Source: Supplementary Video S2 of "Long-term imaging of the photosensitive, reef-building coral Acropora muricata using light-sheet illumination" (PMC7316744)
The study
The authors build a wide light-sheet microscope (L-SPI, 488 nm excitation from the side, detection from above) to film small living colonies of the reef-building coral Acropora muricata, and test how the coral responds to different amounts of excitation light.

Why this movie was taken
It is part of the basic description of live polyps at several scales, here one small polyp at an early stage of development, with budding tentacles, imaged at 20X. No dye or transgene is used. Green is the coral tissue's own fluorescence; magenta is chlorophyll autofluorescence of the symbiotic algae (zooxanthellae). Single merged panel. The paper generally collapses z-stacks by maximum intensity projection; this is not stated for this movie, nor is its irradiance. The list of videos gives 4.7 h; the clock in the last frame reads 4.8 h. The frame interval is not stated. Scale bar 100 µm (printed in the first frame).

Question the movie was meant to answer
How are the symbiotic algae distributed in a small developing polyp, and what do the polyp, its tentacles and the algae do over several hours of imaging?

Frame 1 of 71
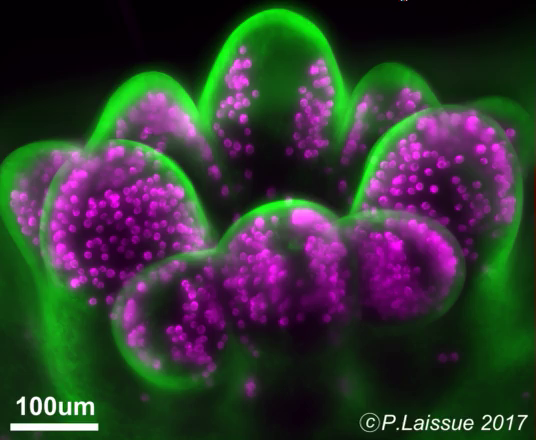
This is a young *Acropora muricata* polyp, a two-layered animal whose short, hollow tentacle buds ring the mouth. Ectoderm covers the outside, and gastrodermis lines a cavity that continues into each tentacle, with thin mesoglea between them. In corals generally, the symbiotic dinoflagellates live inside gastrodermal cells, each in a host-derived vacuole, and pass photosynthetic sugars to the host in return for inorganic carbon and nutrients. Host fluorescence, probably largely from GFP-like proteins, marks the animal tissue; chlorophyll marks the algae.

About ten blunt buds are visible, plump and partly extended, which suggests that fluid pressure in the cavity is holding them out against relaxed muscle. Host signal is strongest in the outer wall, while the algae sit inside it as separate bodies roughly 8–10 µm across, the size expected of single algal cells. In the tallest bud, algae form a band along each flank and leave the tip and middle nearly empty. Overlapping buds show through one another, so this is probably a projection through depth; the empty middle may then be a strip of wall poor in algae on the face turned toward us, rather than a lumen seen in section. Other buds are densely stocked, and the column below holds few visible algae, though depth and focus may hide some.

The movie can test whether the buds contract, extend or grow, and whether algae move within the lining, divide or are expelled. One frame cannot show whether any are moving.

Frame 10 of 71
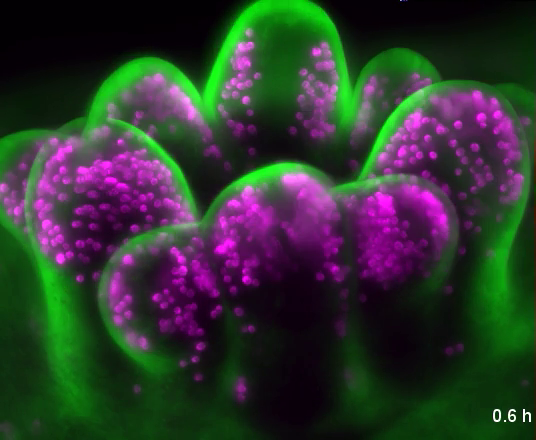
The polyp is stretching upward in small pulses, which points to muscle and fluid pressure rather than growth. By 0.6 h the front central bud's tip has risen roughly 40 µm and the other buds by less, while sparse algae low on the column have barely risen, so the tissue between is lengthening rather than the whole polyp drifting. The rise is uneven: the tallest bud dips around 0.5 h, then re-extends within minutes, too fast for cell division. Probably longitudinal muscle briefly tightens and relaxes against the fluid-filled cavity.

The front bud changes most. It flattens and leans at 0.5 h, its algae crowding toward the tip, then rounds up again with its base still nearly clear of visible algae; rotation or a shift in depth could also contribute. In the tallest bud the two algal bands keep almost the same arrangement, as expected if host gastrodermis carries them passively. No expulsion or division is evident.

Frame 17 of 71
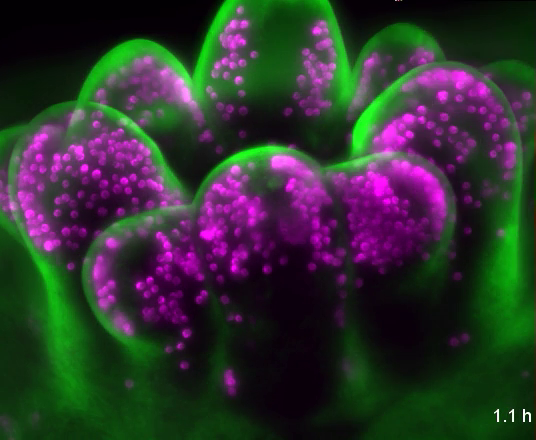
The polyp extends further, but not steadily: the buds sag just after 0.6 h, then rise over the next half hour until the tallest tip leaves the view. Most buds end roughly 20 µm higher, while algae at the base rise only about half as far. Part of the rise is therefore shared displacement and part is stretching, probably as longitudinal muscle relaxes and cavity fluid refills the buds.

In the large bud left of the mouth, flattened, crowded algae become round and evenly spaced with no clear gain in number. The gastrodermis carrying them probably unfolded or turned; movement during acquisition may have exaggerated the crowding at 0.6 h. In the large bud opposite, algae abruptly bunch along the mouth-facing flank by 1.1 h, as expected if that side shortens and bends the bud inward, although rotation could look similar.

The tallest bud keeps its two algal bands, which supports passive carriage by host tissue. No division or expulsion is evident.

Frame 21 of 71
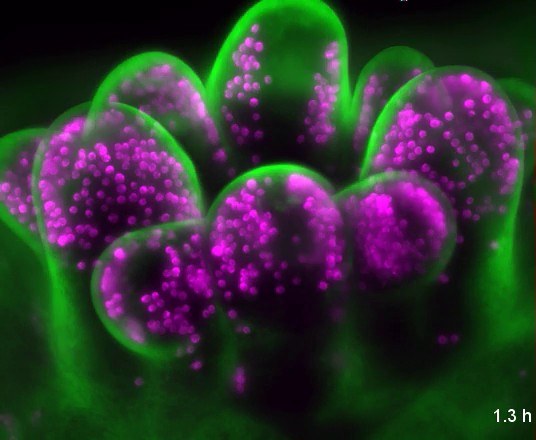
The polyp partly retracts, reversing much of its recent extension. The front central bud holds its height until about 1.2 h, drops roughly 20 µm within one frame interval, about 4 minutes, then stays low; the tallest bud follows, bringing its tip back into view. Algae at the base barely descend but shift inward from both sides, so the column probably shortens and narrows slightly as longitudinal muscle contracts and some cavity fluid is displaced. Excitation light could provoke this, but spontaneous contraction is equally possible.

Individual buds also move separately. The front bud beside the central one shrinks back around 1.3 h, then partly re-expands with its algae more crowded. In the large bud behind it, the mouth-side bunching disperses within one interval, supporting reversible bending or rotation. Algae briefly look elongated in one bud after another; because they become round again, this is probably tissue moving during acquisition, not division. No expulsion is evident.

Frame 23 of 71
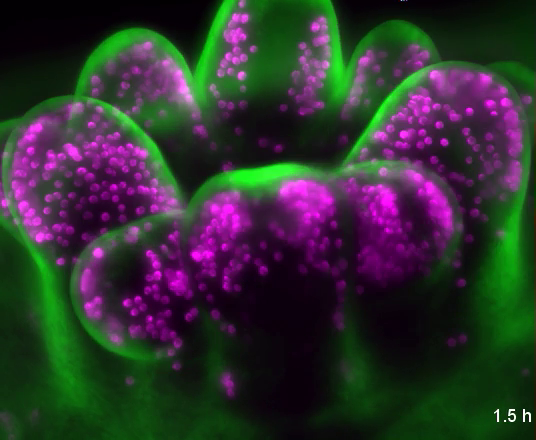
The polyp reopens within about 8 minutes, reversing the retraction: the tallest and rear buds rise roughly 25–30 µm, while the large bud left of the mouth swings outward. Algae on either side of the lower column move apart, undoing their earlier inward shift, so the column widens as the crown rises. This fits relaxed muscle and cavity refilling better than growth. The quick recovery shows that the 1.2 h retraction was not a lasting withdrawal from light, though it does not exclude light as its trigger.

The front central bud behaves differently. It rises slightly with the others, then slumps and broadens; its algae gather into two clusters, and the ectoderm at its apex becomes a thick, bright cap. Local contraction or folding probably stacks more fluorescent tissue there, since protein synthesis would be too slow, though a turn relative to the light sheet could contribute. The tallest bud's algal bands travel intact. No expulsion or division is evident.

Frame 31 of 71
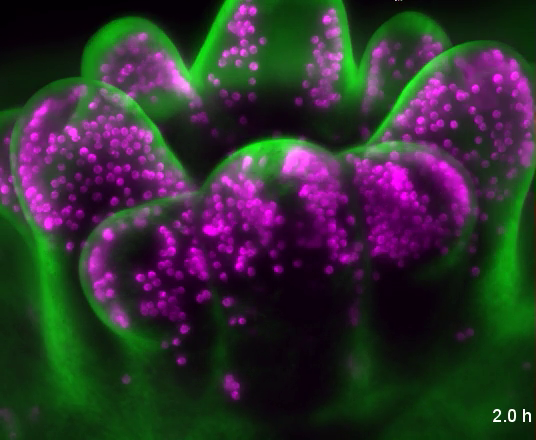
The polyp interrupts its extension with another brief contraction, then ends taller. The large right bud bends first, at 1.6 h: its ectoderm thickens on the mouth-facing side and its algae bunch, and it recovers within one interval. At about 1.7 h the large left bud draws inward, the front central bud shortens into a near sphere, and its right neighbour narrows, deepening the cleft between them. They re-expand by 1.8 h. By 2.0 h the front and large side buds have risen roughly 20–30 µm and the tallest and rear buds only about 10 µm, and the crown leans slightly to one side, while algae at the base hardly move. The upper column and buds are therefore lengthening, mostly at the front and sides, probably as muscle relaxes and cavity fluid refills them. After two hours of imaging, these recoveries argue against progressive withdrawal, though light could still affect their timing.

The front bud's thick apical cap spreads into a thinner crescent within one frame interval, about 4 minutes, as the bud rounds up. That favours folded tissue or changed orientation over new fluorescent protein. Its algae remain in two flanking groups around a sparsely stocked middle, and host tissue probably carries them. No division or expulsion is evident.

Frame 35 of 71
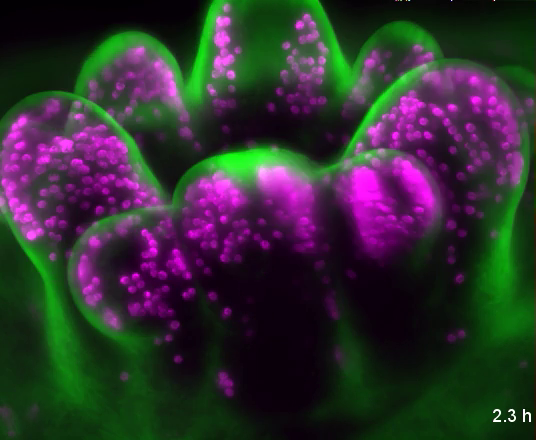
The polyp contracts again and this time recovers only partly. The base moves first: at 2.1 h the front buds round into spheres while their tips hold height, and algae low on the front and left of the column are pulled roughly 15–35 µm upward and about 20 µm toward the midline within one interval. In the next interval the tallest tip drops back into view and the right base narrows too. Base and crown thus draw toward each other, as expected when longitudinal muscle shortens the column. The large bud right of the mouth shortens most: its algae look streaked, then its tip falls by several algal diameters within about 4 minutes. It re-expands over the next two frames with its algae round again, so tissue moving during acquisition explains the streaks better than division. Earlier contractions came near 0.6, 1.2 and 1.7 h, hinting at a loose half-hourly rhythm, which could be spontaneous or light-driven.

By 2.3 h the base algae are back near their 2.0 h positions while the crown leans left, probably because muscle tone is uneven around the column. The front central bud flattens and its bright ectodermal cap returns within one interval, strengthening the case for reversible folding or turning. Its right neighbour narrows and crowds its algae, though motion blur exaggerates this. No expulsion is evident.

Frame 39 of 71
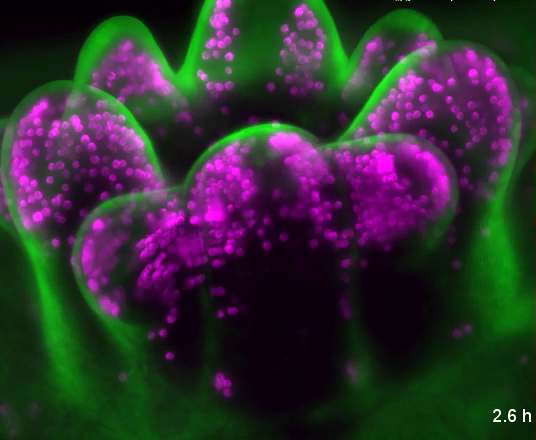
The polyp completes the recovery left unfinished at 2.3 h. By 2.6 h the front central bud has risen roughly 25 µm and the large bud right of the mouth about 20 µm, while algae at the base stay nearly in place. The upper column and buds are therefore lengthening again, probably as muscle relaxes and cavity fluid returns. Around 2.4 h the tallest bud dips and the large left bud swings inward with streaked algae; both recover within one interval, so the buds can still contract separately during the general extension.

The front central bud's thick cap thins within the first interval as its apex domes up, again favouring unfolding or turning. Its right neighbour broadens, and its merged algal mass loosens into more distinct cells, although a dense patch persists, perhaps overlapping layers of gastrodermis. At 2.6 h streaked algae near the cleft between the front left and central buds suggest tissue caught mid-movement, possibly a new local contraction. No division or expulsion is evident.

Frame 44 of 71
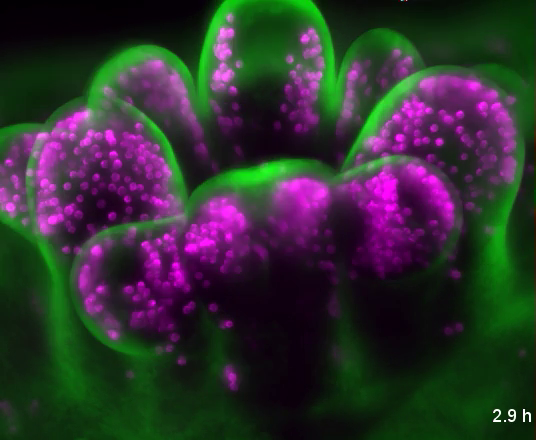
The polyp contracts again as a whole, after a series of separate bud movements. The streaked algae seen in the front left bud at 2.6 h are round by the next frame, so that movement was brief. The large left bud bends inward and recovers, then the large right bud shortens with streaked algae. By about 2.9 h several buds draw in together and the front central bud becomes a sphere. In that same interval algae low on the column shift inward by roughly 10 µm from both sides, so the column narrows before the crown falls.

The crown drops in the last interval, about 4 minutes: the tallest bud sinks roughly 30 µm, bringing its tip back into view, and the front central bud flattens by about 20 µm. This fits longitudinal muscle shortening the polyp and displacing cavity fluid. The large right bud has already re-expanded, so the contraction is not uniform.

The front bud's thick ectodermal cap returns with its slump, linking it to folding or tilting. This contraction comes 0.7 h after the last, so any rhythm is irregular. No division or expulsion is evident.

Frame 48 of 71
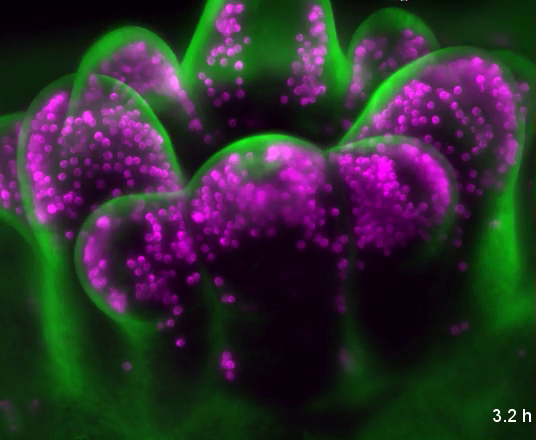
The polyp recovers from the 2.9 h contraction and stretches taller, again in steps. By 3.0 h the tallest tip has nearly left the view and the front central bud has domed up; the crown then sags a little before rising again. By 3.2 h most buds are roughly 20–30 µm higher, while algae on the lower column rise less and some hardly move, so the upper column has lengthened, probably as muscle relaxes and cavity fluid refills it. The crown also swings left and returns within one interval, which suggests brief uneven muscle tone.

The front central bud's cap thins as the bud domes, before its apex gains any height, so the cap follows the bud's shape rather than its extension. In the last interval, about 4 minutes, its two algal groups merge into a continuous, partly blurred band across the once-sparse middle. Division is far too slow for this; a turn or fold of the gastrodermis is likelier. Its right neighbour's algae smear at 3.0 h but resume nearly the same arrangement, consistent with a brief twitch. No expulsion is evident.

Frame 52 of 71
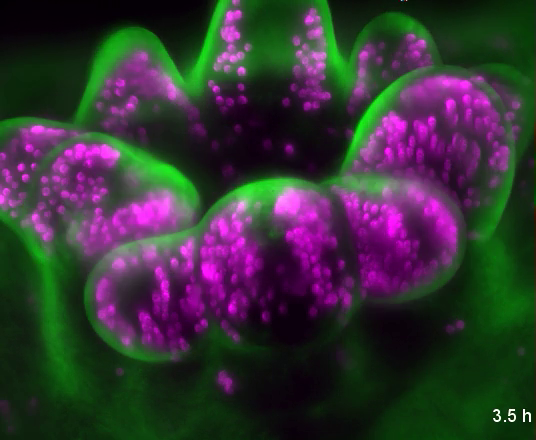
The polyp contracts again, this time mainly on the side facing us, as if its muscle shortens by sector. The front buds fall in two steps: all of them drop roughly 25 µm in one interval at 3.4 h, nearly hold their height through the next, then drop about 30 µm more at 3.5 h. The front central bud's tip ends about five algal diameters lower, and the bud rounds into a sphere over the column. An algal cluster low on the front column drops about two diameters, mostly early, so that wall shortens or shifts too. The tallest and rear buds barely descend, unlike in earlier whole-crown retractions.

The large left bud rounds, then bends sharply toward the mouth. Ectoderm thickens at its mouth-facing tip and its algae split into two groups, probably because contraction bunches the ectoderm and folds or turns the gastrodermis. Algae in the front and large right buds are drawn out in one shared direction, so they are probably being carried downward during acquisition, not dividing.

The front central bud's merged band separated again within one interval, supporting a passing fold or turn. No expulsion is evident.

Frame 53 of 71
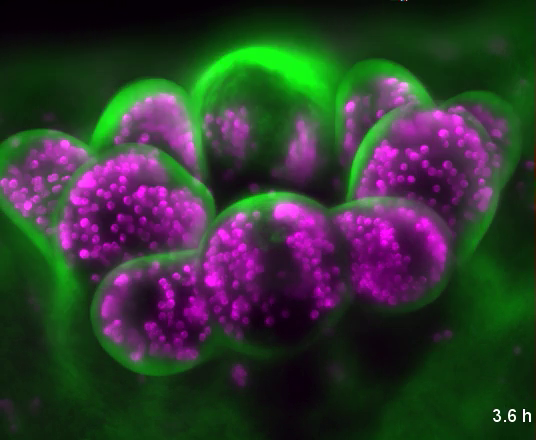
The contraction has now spread to the back of the polyp, so what looked confined to the front at 3.5 h was the first stage of a whole-crown retraction. Within one interval the rear buds drop about five algal diameters while the front buds, already shortened, sink only one or two. The tallest bud collapses most, from beyond the view to a low dome. Its algal bands shorten as well as descend, so the bud itself shortens, probably by longitudinal muscle. Algae low on the column move inward from both sides, again consistent with narrowing as cavity fluid is displaced.

The tallest bud's tip gains a thick, bright ectodermal cap with an uneven inner edge. As in the front central bud, it appears with shortening, favouring bunched tissue over new protein. The large left bud rounds up and its two algal groups disperse, probably by unfolding or turning. Streaked algae elsewhere are round again, supporting movement rather than division. No expulsion is evident.

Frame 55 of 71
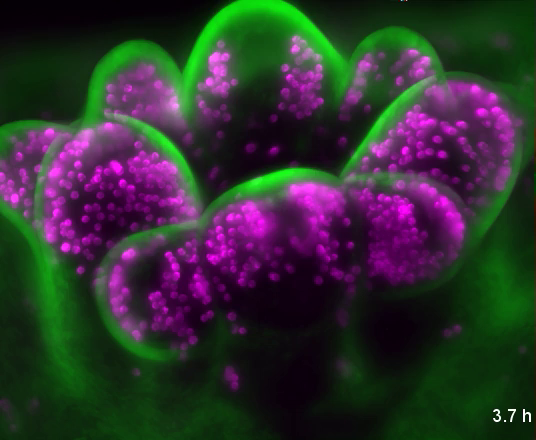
The polyp reopens within about 8 minutes, reversing the whole-crown retraction. The tallest bud rises about five algal diameters, and its two algal bands lengthen with it. Algae on either side of the lower column move apart, so the column widens again, probably as muscle relaxes and cavity fluid returns. Recovery is staggered: the tallest bud begins in the first interval, while the rear bud to its left stays short, with a thick ectodermal cap, and extends mostly in the second. The front left bud briefly narrows, crowding its algae, then rounds out, showing local contraction during the general recovery.

The tallest bud's cap thins as it stretches, supporting reversible bunching of ectoderm rather than new protein. The front central bud, however, flattens and thickens its cap while rising, so the cap tracks folding or tilt better than loss of height, as I earlier emphasised. Its algae briefly span the middle, then regroup toward the top, again too fast for division. No expulsion is evident.

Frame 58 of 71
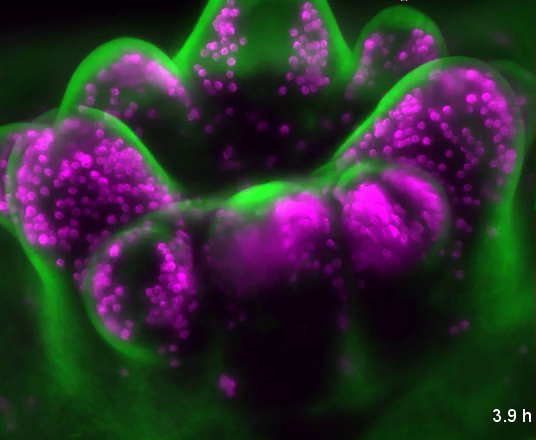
The polyp keeps reopening at the rear while its front buds contract, so muscle again appears to act by sector. The tallest bud lengthens until its tip leaves the view, its algal bands rising about three to five algal diameters intact, and the large left bud swings outward. Algae on either side of the lower column move slightly apart, consistent with refilling of the cavity.

Recovery is not smooth: the rear left bud slumps at 3.8 h under a thick ectodermal cap, then domes up and broadens within one interval as the cap thins. At the front, the central bud sinks slightly. Its ectoderm bunches into a compact bright lens and its two algal groups merge into a blurred mass by 3.9 h, probably as the gastrodermis folds or turns out of focus. Its right neighbour narrows, with streaked algae, while the front left bud rounds up around a core clear of algae, which may be its lumen or a stretch of wall with few algae. The blur hides individual algae there, so their disappearance is not evidence of loss, and no expulsion is evident.

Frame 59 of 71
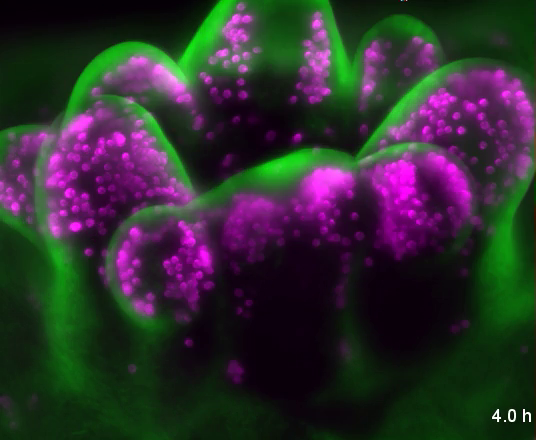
The front of the polyp re-extends while the back sags slightly, reversing the sector pattern seen at 3.9 h. Within one interval, about 4 minutes, the front central bud's apex rises more than three algal diameters and its neighbours about two, while the tallest and rear right buds sink by about one. Probably the front muscle relaxes and cavity fluid moves into the front buds; a backward tilt of the crown would look similar. The crown also leans right: most buds shift that way by one to three diameters, whereas algae low on the right column stay put, which argues against drift of the whole polyp.

The front central bud's blurred algal mass separates again into two groups with individual cells visible, confirming that those algae were hidden, not lost. Its compact ectodermal lens spreads into a longer cap, as expected of unfolding tissue. The right neighbour rounds out, and its streaked algae become round. No expulsion or division is evident.

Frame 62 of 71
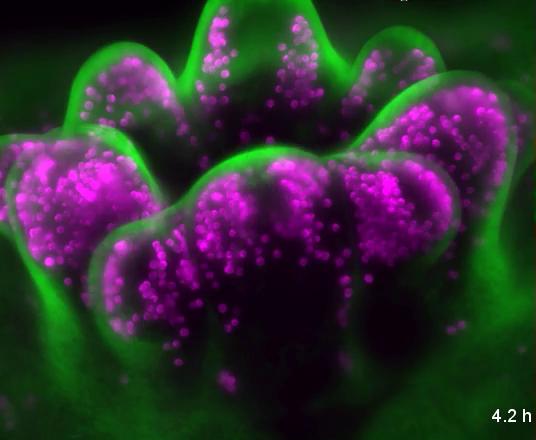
The crown leans a little further right until 4.1 h, then swings left and shortens on that side, probably as muscle tone shifts around the column. The tallest bud moves about 17 µm right in the first interval and then about 35 µm left over the next two, while algae low on the right column barely move, so the upper polyp bends rather than drifts.

The large left bud changes most. It rounds up in the first interval, then becomes a sphere bent outward, its tip about four algal diameters lower by 4.1 h. Its algae are strongly streaked there but round again one interval later, packed toward the apex as the bud starts to regain its shape: tissue moving during acquisition, not division. The front left bud slumps with it, then regains its clear core, suggesting that neighbours partly share the contraction.

The front central bud instead domes up and its cap thins. Its blurred left group resolves into individual algae, again favouring unfolding or turning over algal gain. No expulsion is evident.

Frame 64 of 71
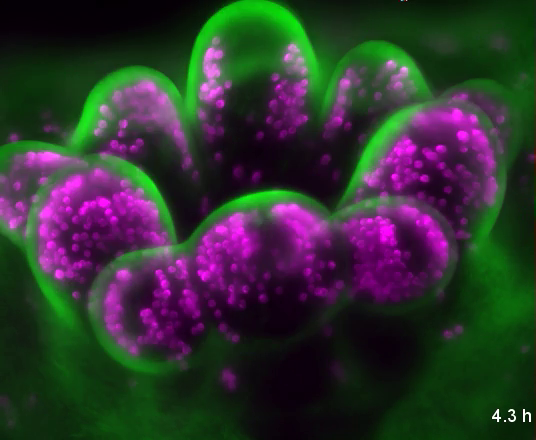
The polyp makes another whole-crown contraction, again starting at the front: this is the order seen at 3.5–3.6 h, about 0.7 h earlier. In the first interval the front buds sink while the tallest and rear buds hold their height; in the second, the front central bud falls fastest, ending about five algal diameters lower, and the rear buds drop too. Contraction probably spreads around the muscle, perhaps through the nerve net, though two examples do not prove a fixed route.

The tallest bud's algal bands descend about four diameters with little shortening, unlike at 3.6 h, so the tissue beneath it probably shortens most this time. Algae on the lower right column barely move. The large left bud rounds up and leans toward the mouth, then broadens while the large right bud shortens.

The front algae streak along the direction of fall and become round again, supporting movement rather than division. The front central bud's cap thickens little despite its descent, further separating cap thickness from height. No expulsion is evident.

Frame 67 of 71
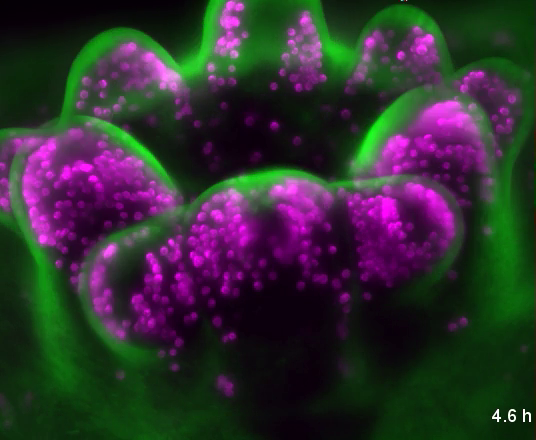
The polyp reopens after the 4.3 h contraction, again quickly and in steps. The rear buds rise, pause around 4.5 h, then rise again over roughly 12 minutes, probably as muscle relaxes and cavity fluid returns. They climb about four algal diameters and spread apart, the front central bud rises about two, and algae at the base barely move. The clefts beside the tallest bud become shallow and bridged by ectoderm, so tissue at the bud bases is being drawn up and stretched, though tilt may contribute. The front central bud loses its spherical lower outline and merges with the column.

Its right neighbour narrows at 4.4 h, its algae blurring, then re-expands within one interval: a local contraction during general recovery. The large right bud extends, then shortens or turns away.

Scattered algae in the opened central area rise about five diameters with the rear wall, so they are probably tissue-bound, not expelled. No division is evident.

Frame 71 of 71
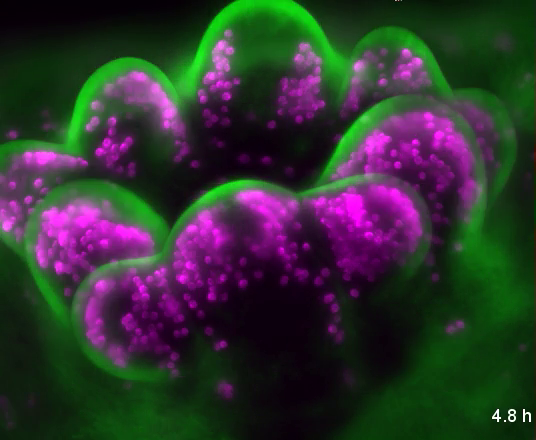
The polyp contracts once more as the movie ends, but the back and left now lead, which weakens the front-first route I suggested. Within the last interval the tallest bud's tip returns to view and its two bands sink roughly 25–35 µm, about three algal diameters, almost intact. The front central bud and its right neighbour keep their height and slide about 25–30 µm left. The paired algae low on the right column barely move, so the upper polyp shortens and bends, probably through uneven muscle tone.

The large left bud rounds up over the earlier intervals, then its tip collapses by roughly 60 µm, about six algal diameters, into a squat dome with packed, blurred algae and thickened ectoderm, as expected of strong local shortening. The front left bud narrows at 4.8 h, then rounds out again.

Scattered algae in the central opening sink about 30 µm with the rear wall, keeping their arrangement, which supports tissue attachment. After 4.8 h the polyp remains active, with no division or expulsion evident; recovery from this contraction is not seen.

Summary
The polyp is a fluid-filled, two-layered animal. Its tentacle buds probably extend as muscle relaxes and cavity fluid refills them, and shorten when muscle contracts and displaces that fluid. Neither muscle nor fluid is labelled, so this is inferred from speed and reversibility.

Over 4.8 h, the polyp repeatedly extended and partly withdrew. Broad or local contractions came near 0.6, 1.2, 1.7, 2.1–2.2, 2.9, 3.5–3.6, 4.3 and 4.8 h. Most began within one or two intervals of about 4 minutes, and recovery took roughly 8–20 minutes, often in steps. Individual buds also bent or shortened alone. At 2.1 and 2.9 h the column base drew inward one interval before the crown fell. Contraction sometimes started at the front (3.5 and 4.3 h) and sometimes at the back and left (4.8 h).

The front central bud's tip peaked about 85 µm above its starting height at 2.6 h, but tissue beside the column had itself risen about 40 µm. By 4.8 h the tip was only about 23 µm above its start, while that tissue had risen about 55 µm and algae at the front base were back where they began. The net change therefore depends on the reference, and the movie shows no clear growth; reversible stretching explains most of the changes. The algae travelled with host tissue.

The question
The movie answers the question partly. Distribution is fairly clear: algae are dense in the buds and sparse on the visible column, though depth may hide some. They lie inside the outer wall. In the tallest bud they form two lengthwise bands, leaving its tip and the face between them nearly empty (frames 1, 48, 71). Their position inside gastrodermal cells fits this but is not resolved.

Behaviour is also clear: the polyp and buds extend, contract and bend reversibly (frames 31–35, 48, 52–55, 62–64, 71). Algae are carried passively, best shown by the tallest bud's two bands. No division, expulsion or new bud is evident, but blur and hidden depth could conceal single events.

The cause of the contractions is not shown here, because this movie's irradiance is unknown and unchanging. The paper's other movies help: a polyp in weak blue light (Video S7) also shortens several tentacles within minutes and re-extends, and one in weak white light (Video S4) shows small, reversible changes in crown width. After a switch to strong blue light (Video S6), tentacles instead end short and stay so. The brief, recovering contractions here resemble the low-light behaviour more than that lasting withdrawal, but those are other, older-looking polyps.

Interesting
1. Broad contractions recur every 0.45–0.75 h, with varying starting sectors. A neural or muscle pacemaker might drive them, as gap-junction-coupled nerve cells do for spontaneous contractions in *Hydra* (PMC3882753); in the stony coral *Euphyllia*, GLWamide neuropeptides contract tentacles and whole polyps (PMC7287070). Recurrence is fairly certain, a true rhythm is not, and a light effect on timing remains possible. Test with longer recordings of this stage at different irradiances, dim far-red controls and calcium imaging of nerve and muscle.

2. The front central bud's ectodermal cap thickens and thins within about 4 minutes, sometimes independently of bud height (frames 23–31, 44–45, 55–59). Folding or turning is likelier than new fluorescent protein; moderately confident. Sparse membrane labelling with fast three-dimensional imaging would separate folding from tilt.

3. Sparse algae form lines running down the column below the clefts between front buds, beside faint fluorescent seams (frames 31, 48, 71). In corals generally, mesenteries attach to the wall between tentacles, so these lines could mark algae-bearing gastrodermis at mesentery attachments, and perhaps a route for stocking growing tissue. The lines are visible, but their identity is a guess and no migration was seen. Test with optical sections, actin staining for mesentery muscle and tracking of single algae over days.

